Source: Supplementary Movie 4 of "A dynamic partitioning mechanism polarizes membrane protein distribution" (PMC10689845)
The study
The authors use live imaging, mainly in Dictyostelium cells, to ask how different classes of membrane proteins are distributed over the plasma membrane while signalling waves and protrusions form.

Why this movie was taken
It tests a synthetic lipid-anchored peptide, PKBR1N150 (the myristoylated first 150 amino acids of the kinase PKBR1), fused to KikGR. It is co-expressed with PHCrac-mCherry, a sensor for the lipid PIP3, which the authors use as a marker of membrane regions where the signalling network is active. The cells are electrofused to make giant cells, and the view is of the ventral, substrate-attached surface. Left panel: PKBR1N150-KikGR; middle: PHCrac-mCherry (both in inverted grey, darker means more signal); right: merge, apparently PKBR1N150 in green and PHCrac in magenta. Frames are 7 s apart; the clock (mm:ss) runs from 00:00 to 11:40. Scale bar 10 µm.

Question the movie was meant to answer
How is the peptide distributed over the ventral membrane over time, and how does its distribution relate to that of the PIP3 sensor?

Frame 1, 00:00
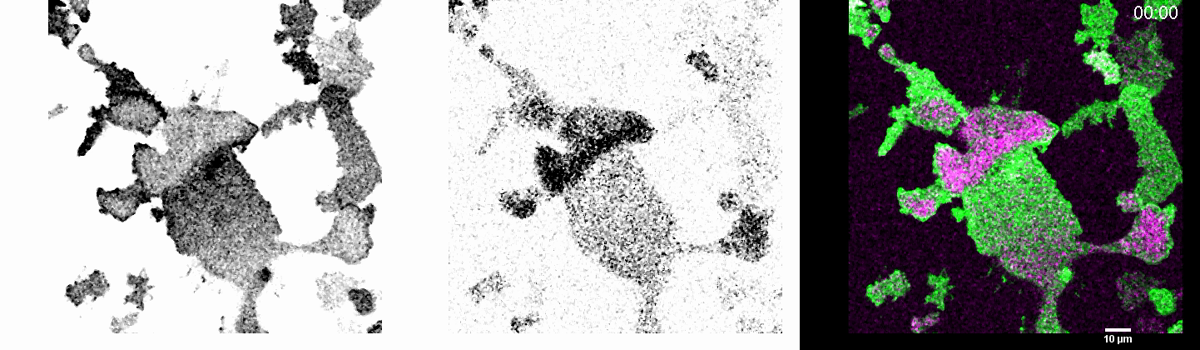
These *Dictyostelium* cells run an excitable signalling network at the membrane. From other work, patches of Ras and PI3K activity raise PIP3 and drive actin assembly, then pass into a refractory state, while PTEN keeps PIP3 low in the resting membrane. On the broad ventral surface of an electrofused giant cell, this activity can travel as waves. PHCrac is cytosolic and reports activity by binding PIP3. PKBR1N150 is held in the membrane by its myristoyl anchor, so the movie asks whether such a peptide stays uniform or is sorted as the active zones move.

The large central cell is already divided into two states. Its upper end and side lobe are in the active state, with dense PHCrac, and PKBR1N150 is sparse there. The rest of the membrane is rich in the peptide and has only weak PHCrac. The sharp border runs across apparently continuous membrane. PKBR1N150 is densest just outside the active zone and thins toward the far end, so the resting membrane is not uniform either. Perhaps the peptide is displaced sideways and piles up there, but one frame cannot separate that from detachment and rebinding, or show which way the border moves. Several smaller cells show the same opposition, including the PHCrac-rich, peptide-poor lobe at the end of the thin tether.

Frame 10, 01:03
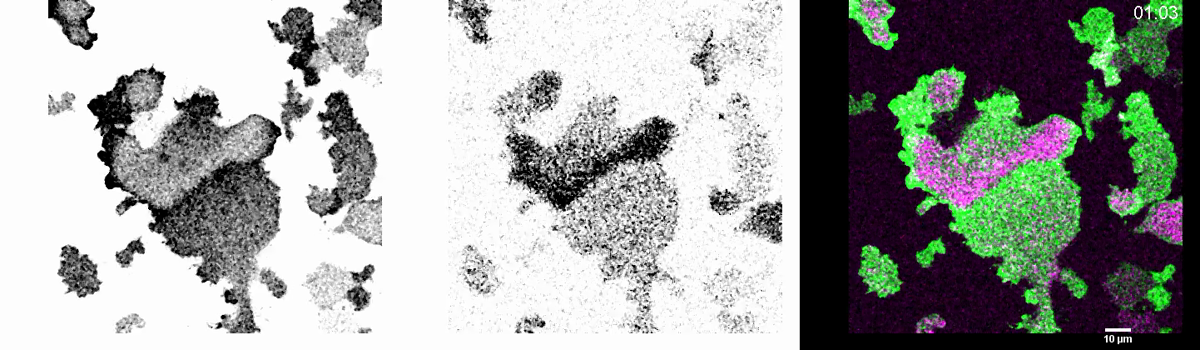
The active zone is a travelling wave. Its sharp front has moved roughly 8 µm into the resting membrane, toward the tail at the cell's far end, while the membrane behind it relaxes. The upper end, dense with PHCrac at 00:00, has lost most of that signal and regained PKBR1N150, beginning at its outer margin and most clearly after about 00:28. The active state is now a bent band with resting membrane on both sides. Its graded back suggests that PIP3 is cleared and the peptide returns more slowly than the front switches membrane on, as expected if refractoriness follows excitation.

The band's two ends push out as broad, smooth lobes, probably driven by actin assembly, whereas the recovered membrane between them has a ragged margin. The thin side tether loses its ventral contact with the cell by about 00:21.

PKBR1N150 stays densest in the first few micrometres ahead of the front and falls by about a third toward the far end. Because this dense zone travels with the front, it fits peptide being displaced sideways into the resting membrane, although rebinding of detached peptide nearby could look similar. Refilling behind the wave shows that depletion is reversible, but not by which route the peptide returns.

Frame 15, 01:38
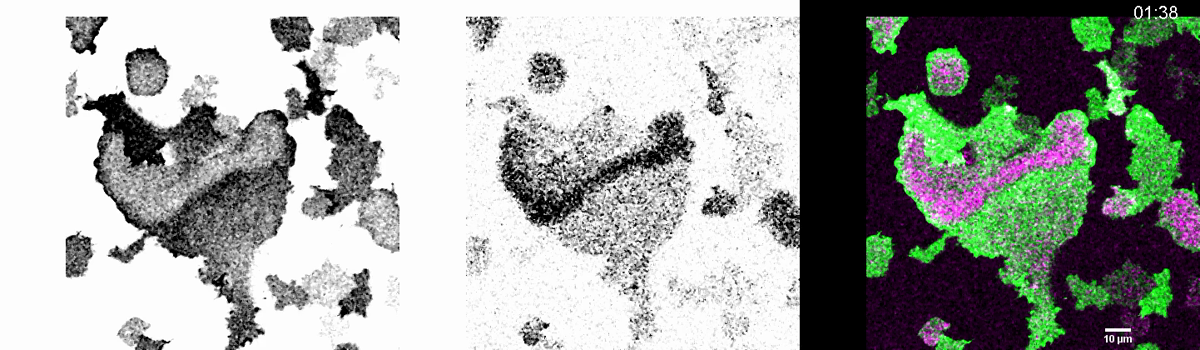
The active state is narrowing as it travels, because recovery now catches up with excitation along part of the wave. The front has advanced only a few micrometres, but toward the right-hand lobe the PHCrac band has thinned to a stripe hugging it. The left lobe stays broadly active and, like the right one, keeps spreading outward, while the resting side tapers toward the far tail.

Inside the left bend, PHCrac is fading where PKBR1N150 is still sparse, so peptide return probably lags PIP3 loss. Farther back, the recovered projection is peptide-rich again. The very dense peptide that now fills much of the notch belongs to a neighbour: a strongly labelled cell body, which was attached to a small PHCrac-rich cell, parts from it by about 01:24 and pushes in between the left lobe and the recovered projection. Its density therefore reflects that cell's own expression, not peptide expelled by the wave.

PKBR1N150 remains denser just ahead of the front than farther away, still consistent with sideways displacement, though rebinding of detached peptide would fit too. Both lobes also carry a thin peptide-rich rim, so their outermost edge is not depleted; it could be displaced peptide or membrane curving up from the substrate.

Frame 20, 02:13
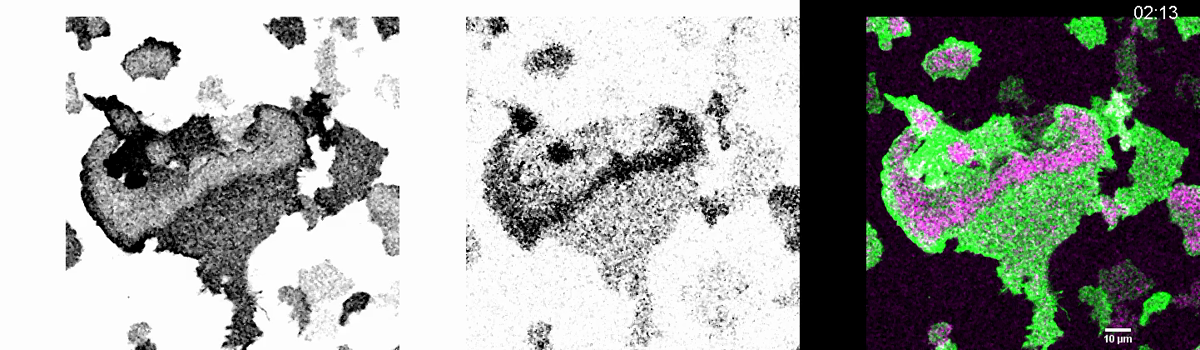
Two new PHCrac patches ignite away from the main band, where the strongly labelled neighbour has pressed into the notch. One lies in that neighbour's outer end, the other at the seam where it meets the recovered membrane. They start as small spots at about 01:45 to 01:52 and reach about 10 µm across by 02:13. PKBR1N150 is lost from each within about a frame or two of PHCrac appearing, so a local burst can exclude the peptide without a wave arriving. These are probably local Ras/PI3K firings. Because one patch sits in another cell and the other at a contact, they do not show that the membrane crossed by the wave has regained excitability; contact may have helped to trigger the second. The surrounding membrane is so peptide-rich that any ring of displaced peptide would be hard to see.

Meanwhile the main front has advanced only a little. The left lobe has spread several micrometres outward, yet PHCrac is fading in its interior and persists nearer its outer edge. PKBR1N150 remains sparse in that fading interior, which strengthens the idea that its return lags PIP3 loss. The peptide-rich side toward the far tail has narrowed, as expected if resting membrane retracts.

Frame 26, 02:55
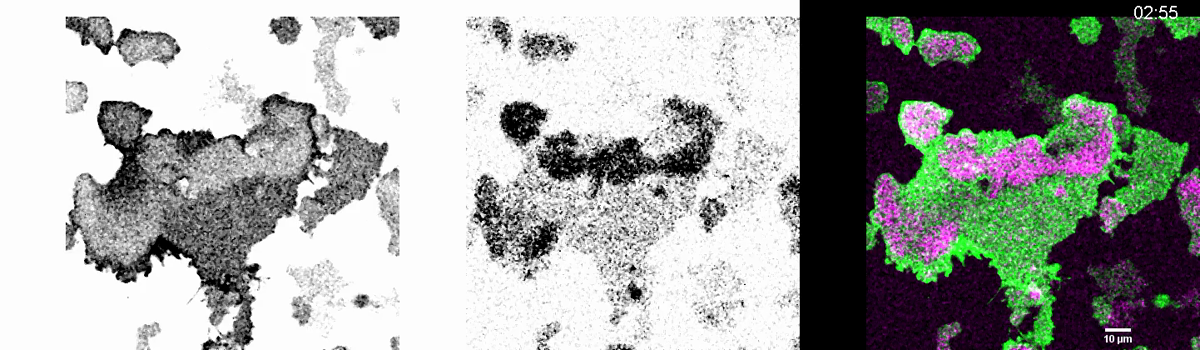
The single wave has broken into separate active zones. PHCrac is lost where the left lobe joined the central band, and the once-sharp peptide border there blurs as PKBR1N150 returns. Meanwhile both new patches expand as local waves. One takes over the outer end of the strongly labelled neighbour, which rounds into a spreading lobe about 17 µm wide; the other grows across the seam through the recovered membrane until it meets the broadened band. Such patches can rebuild a front from behind, so activity persists as parts of the old wave die.

The neighbour's dense peptide in the notch thins from about 02:27 to 02:34, and its abrupt edge becomes a gradient running into the depleted left lobe. The two membranes have probably fused, letting the neighbour's peptide spread sideways; that makes lateral diffusion a likely route of refilling, although one cell sliding over the other could contribute. The new lobe keeps more PKBR1N150 than the older active zones despite dense PHCrac, probably because it comes from a cell that expresses more of it.

The left lobe's trailing arm thins, breaks and withdraws by 02:55, while its lower margin becomes ragged and peptide-rich, perhaps as local protrusion weakens.

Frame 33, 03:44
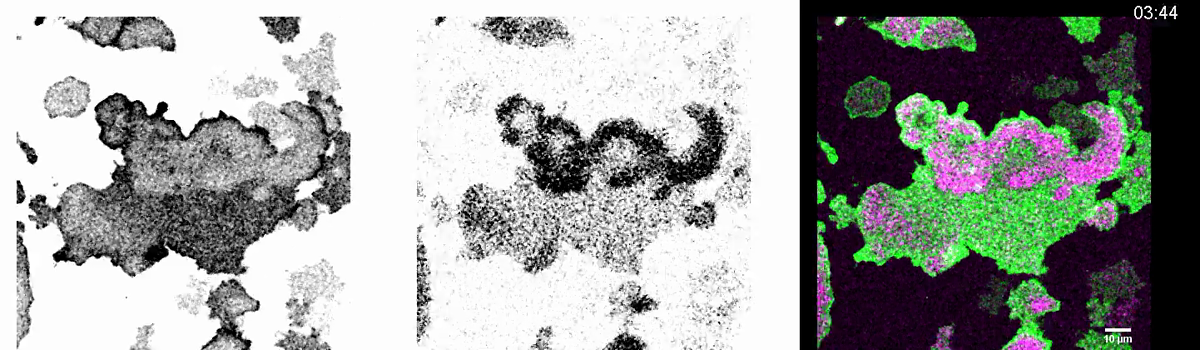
The new patches have opened into rings, because recovery now follows excitation outward from each ignition site. PHCrac hollows out in the upper-left lobe and the band's centre by about 03:16 to 03:30, then in the patch between them by 03:37. Where rings meet they merge into a chain and do not cross, as expected if each leaves refractory membrane behind it.

PKBR1N150 rises in the central ring's core as PHCrac falls, and by 03:30, while the PHCrac ring is still closed, it has regained nearly half of its lost density. A small enclosed core can thus refill within tens of seconds, so refilling probably does not wait for an opening; rebinding from the cytosol, or leakage across the incompletely depleted ring, could supply it. From 03:37 the ring has a gap toward the resting side, which adds a possible lateral route.

The left lobe fades toward rest: PHCrac becomes weak and diffuse, the peptide gradually returns, and its margin draws in. The front facing the far tail has nearly stalled, while a small PHCrac spot just ahead of it persists without spreading. The tail's ventral contact parts by about 03:30, leaving a separate far-end piece.

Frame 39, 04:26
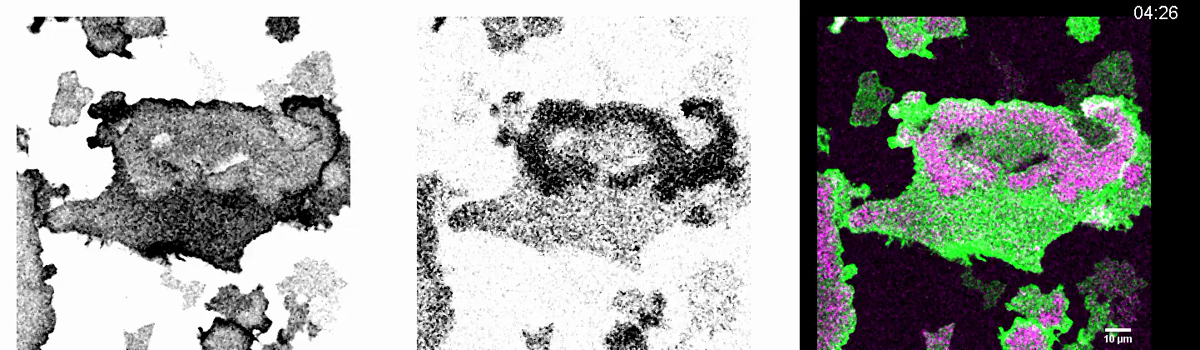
The separate active zones have joined into one broad ring around a recovering centre. The central ring and the patch beside it merge, and by 04:26 the PHCrac-rich upper arm has pushed outward, replacing the scalloped margin with a nearly straight one. This fits outward-travelling activity driving protrusion. PKBR1N150 stays sparse beneath PHCrac and is partly restored inside. The PHCrac ring still has a gap on the resting side, so peptide could enter by lateral flow as well as by rebinding.

Part of the hollowing is not recovery. Inside the ring, a round gap and later a slit lose both markers, probably where ventral membrane lifted off the substrate.

The front facing the resting side remains nearly stalled, although the small PHCrac spot ahead of it has fused with the band. The left lobe collapses into a tapering, peptide-richer tail with fringed lower edges, as expected of retracting membrane. The upper-left projection also shrinks, losing most PHCrac while PKBR1N150 becomes dense.

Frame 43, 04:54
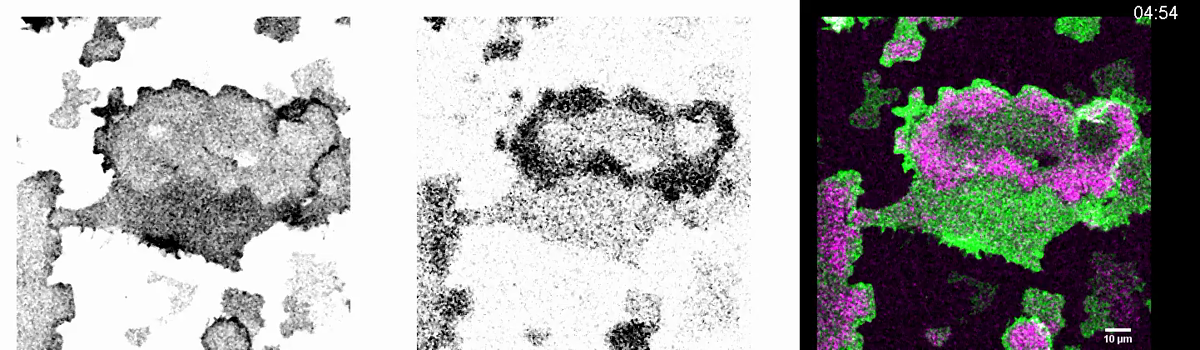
The active zone is now a nearly closed ring pushing outward against the cell's upper margin. PHCrac fills the gap on the resting side, while the hook in the right-hand lobe curls shut and joins the main ring. The upper margin advances several micrometres and its straight edge breaks into smooth scallops, as expected if actin assembly beneath the ring drives several local protrusions. On the opposite side the border with resting membrane barely moves, perhaps because the membrane ahead is less excitable.

PHCrac clears further inside the main ring, yet PKBR1N150 there stays well below its resting-side density. This supports incomplete, delayed refilling, and closure of the ring may now hinder lateral entry. The hook's interior cannot be read the same way, because a weakly labelled neighbouring cell lies pressed into it. Both markers dim together across the cells by 04:54, probably an imaging change, so only the contrast between regions is informative.

The round gap and slit shrink and partly regain signal, consistent with lifted ventral membrane reattaching. The left tail narrows and loses PHCrac, and the upper-left projection shrinks to peptide-rich remnants, both consistent with retraction.

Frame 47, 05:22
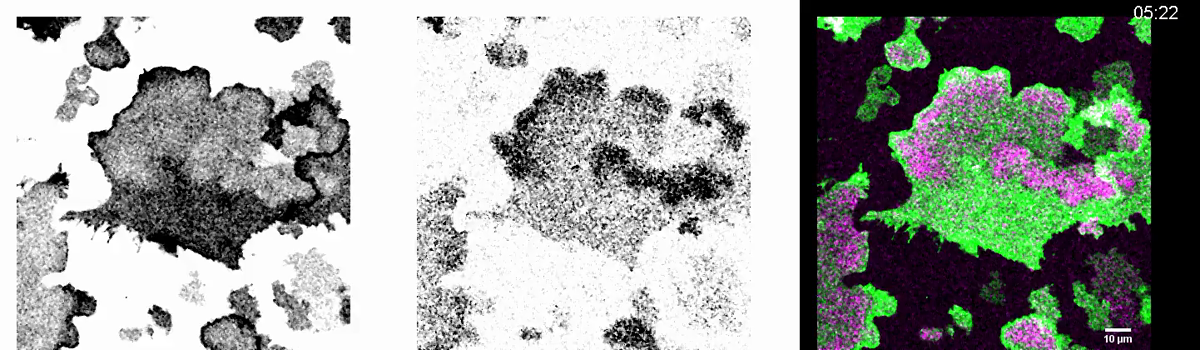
The nearly closed ring has broken into separate arcs. PHCrac fades from its lower-left side by about 05:15, and PKBR1N150 then extends from the resting side into that opening as a gradient, replacing the sharp border. The timing supports lateral entry once the active barrier lapses, although local rebinding could look similar. Both markers brighten again together, as expected of an imaging change, so the contrast between regions is the safer guide.

The left and upper arc still travels outward. It sweeps through the ragged remnants of the old projection, which become a smooth, spreading margin of broad lobes, as expected if the wave restarts actin-driven protrusion. The lower-right band stays strongly active.

Beside the right-hand lobe, very peptide-dense tongues push inward, probably from a strongly labelled neighbour pressed against the lobe's outer edge, with the weakly labelled neighbour next to them. The slit reopens and shifts toward them, so its earlier reattachment did not last. The hook is breaking up there as the main cell draws away from these bodies. The left tail loses its ventral contact with the neighbouring cell by 05:22, leaving fine fringes consistent with retraction.

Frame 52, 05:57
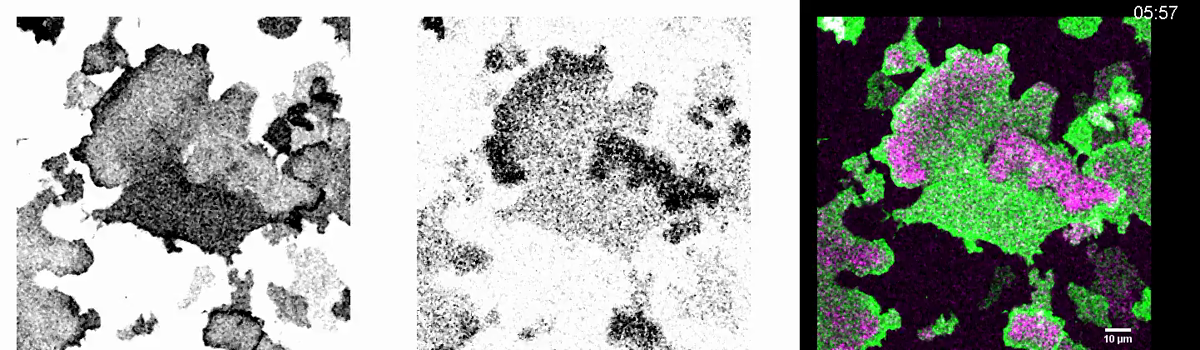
The outward arc is recovering along its length while activity persists at its lower-left end. PHCrac becomes weaker and patchier behind the upper margin, but by about 05:43 it is concentrated in a compact lower-left lobe with a sharp inner border. The upper and left margins still push outward a few micrometres, consistent with continuing protrusion. PKBR1N150 stays sparse beneath the dense PHCrac, and its restored gradient now reaches well into the former ring centre. That membrane remains below resting-side density even with a wide opening, so an active barrier alone does not explain slow refilling.

The lower-right band stays strongly active and peptide-poor, broadening toward the former slit. The slit opens into a gap between the band and the neighbouring bodies at the former hook, where PHCrac survives only as separate spots, so the hook no longer exists as part of a ring. The projection between arc and band narrows as it loses PHCrac, and the resting side's left tail shortens; both fit retraction without local activity. A thin cleft low in both markers appears at the band's inner end, probably lifted or folded membrane.

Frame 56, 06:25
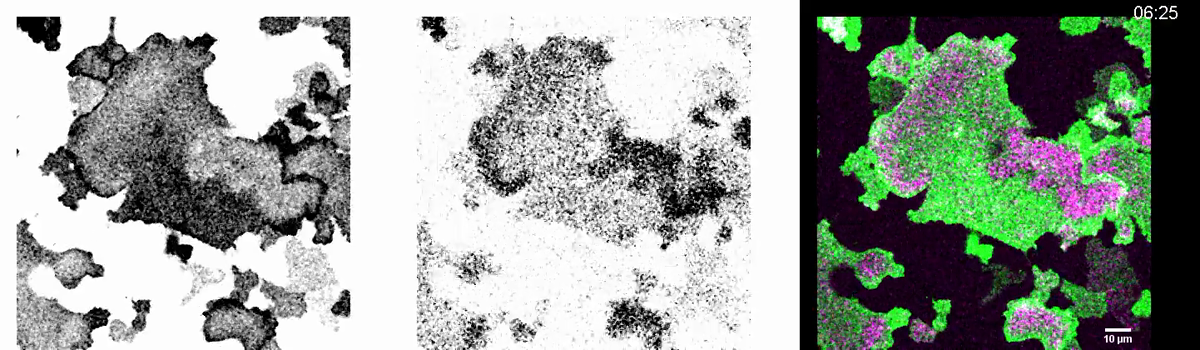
The upper and left arc is withdrawing from the membrane it crossed, and PKBR1N150 is re-entering there. PHCrac fades through the arc's interior and upper part, leaving by 06:25 a crescent along the left margin. The lower-left lobe's sharp inner peptide border lasts until about 06:11, then blurs, so the peptide again returns after PIP3 starts to fall. PKBR1N150 now forms a long gradient from the resting side through the former ring centre, lowest toward the left and upper margins. This fits lateral spread from the resting membrane, but those margins were also active most recently, so slower local rebinding would give the same pattern.

The left margin still advances a few micrometres beneath the remaining crescent, consistent with continuing protrusion. The projection between arc and band collapses by 06:11, leaving fine fringes typical of retraction. The lower-right band, by contrast, stays PHCrac-dense and peptide-poor, and its outer end broadens, showing that recovery is local, not cell-wide.

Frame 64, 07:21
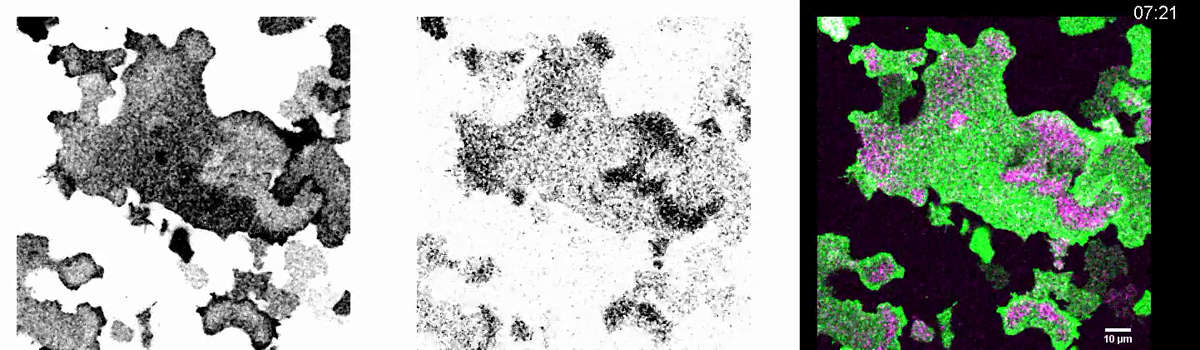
The lower-right band is now hollowing, as the earlier patches did when they became rings. PHCrac splits from about 06:46 into an outward arc, a thin strip facing the resting side and the right-hand lobe. The arc drives a broad bulge several micrometres into the notch, consistent with actin assembly beneath it. PKBR1N150 stays sparse between arc and strip after PHCrac falls, again fitting delayed refilling, although brief gaps in both markers suggest some membrane lifted there.

A compact PHCrac spot ignites around 07:00 in the refilled former ring centre and is about 7 µm across by 07:21. PKBR1N150 falls beneath it by about 40% within roughly 15 s of PHCrac rising, as fast as in the patches seen at 02:13. The peptide there had recovered to only about 85% of the resting-side density, so this membrane regained excitability before its composition was fully restored.

PHCrac stays dense or re-intensifies toward the left margin until about 06:53 as that lobe spreads against a neighbouring cell, then weakens. PKBR1N150 refills much of the upper membrane, whose left edge retracts into a deep concavity once activity fades there.

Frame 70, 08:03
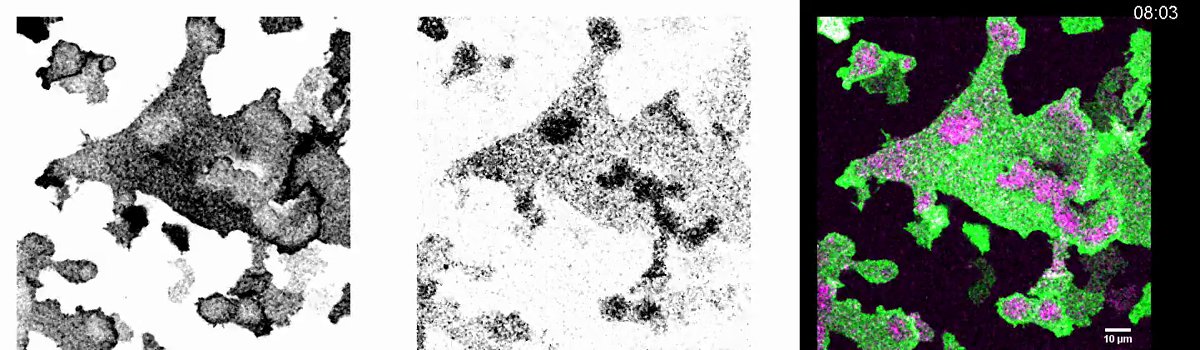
The ignition site in the refilled centre has become a true active zone. Its PHCrac spot expands roughly twofold, from about 7 to 15 µm across, and the peptide-poor area widens with it. PKBR1N150 was already clearly reduced in the spot's centre at 07:21; what grows afterwards, and becomes obvious by about 07:42, is mainly the depleted area, so exclusion keeps pace with PIP3 and does not trail it by tens of seconds. No dense peptide ring forms around it; displaced molecules may disperse or detach. The patch has not hollowed yet.

Older activity is meanwhile dying at the edges. As PHCrac fades, the left lobe narrows to a tapered, peptide-richer tail and the upper-left margin withdraws into a smooth concave arc with fine fringes, consistent with contraction between remaining adhesions. The upper arm thins, but its tip keeps a PHCrac-rich, peptide-poor lobe. The arc in the notch also weakens; PKBR1N150 refills there and its rounded bulge becomes angular. The strip facing the resting side remains strongly active, bordered by a gap in both markers, probably lifted membrane.

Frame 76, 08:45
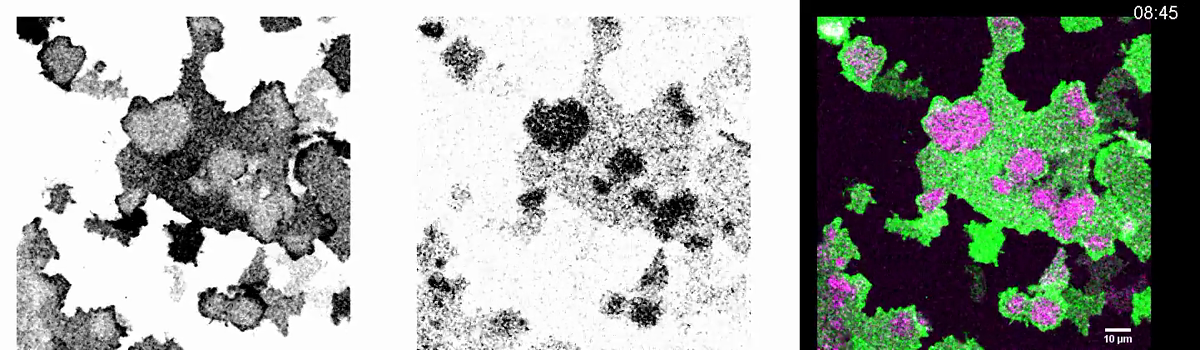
The new active zone has reached the cell edge and is driving protrusion there. Its PHCrac patch grows from about 15 to more than 20 µm across and meets the upper-left margin around 08:17 to 08:24. The concave edge then bulges into rounded lobes, consistent with actin assembly turning outward once the wave reaches the border. PKBR1N150 is now clearly depleted with a sharp boundary, but the new lobes initially carry peptide-rich caps low in PHCrac; the patch then advances into the left one. The patch stays filled, so recovery has not yet begun at its centre.

The left tail loses contact with a small peptide-rich piece by 08:10, retracts quickly leaving fine fibres, and rounds up by 08:31, as expected where PHCrac has faded.

The strip facing the resting side breaks into compact PHCrac patches, each still peptide-poor, while the gap beside it shrinks, probably as membrane reattaches. The arc in the notch was not simply dying: a compact part re-intensifies. The upper arm's tip instead loses PHCrac and regains peptide.

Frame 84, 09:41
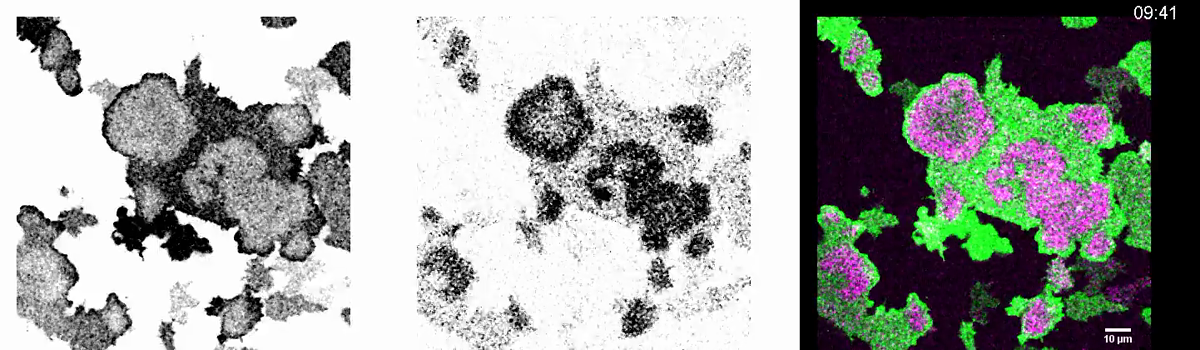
The upper-left active zone has matured from a filled patch into an expanding ring, because recovery now starts at its centre. PHCrac begins to thin there around 09:06 to 09:13 and is clearly hollowed by 09:34, while the ring's outer edge keeps moving and the zone widens by about a third. The cell margin swells with it into a smooth, rounded lobe, as expected if actin assembly follows the ring. PKBR1N150 stays sparse across the whole disc, including the recovering centre. This centre is fully enclosed by active membrane, so the lag shows that local rebinding is not rapid over about 30 s; it fits a barrier to lateral entry but does not prove one.

The compact patches near the former gap rebuild a broad zone. The central one arcs around peptide-rich membrane and fuses with the lower-right band by 09:34, as the gap closes, probably by reattachment. PHCrac strengthens again in the upper-right lobe, which rounds out, whereas the peptide-rich upper arm, low in PHCrac, withdraws to a spiky stub.

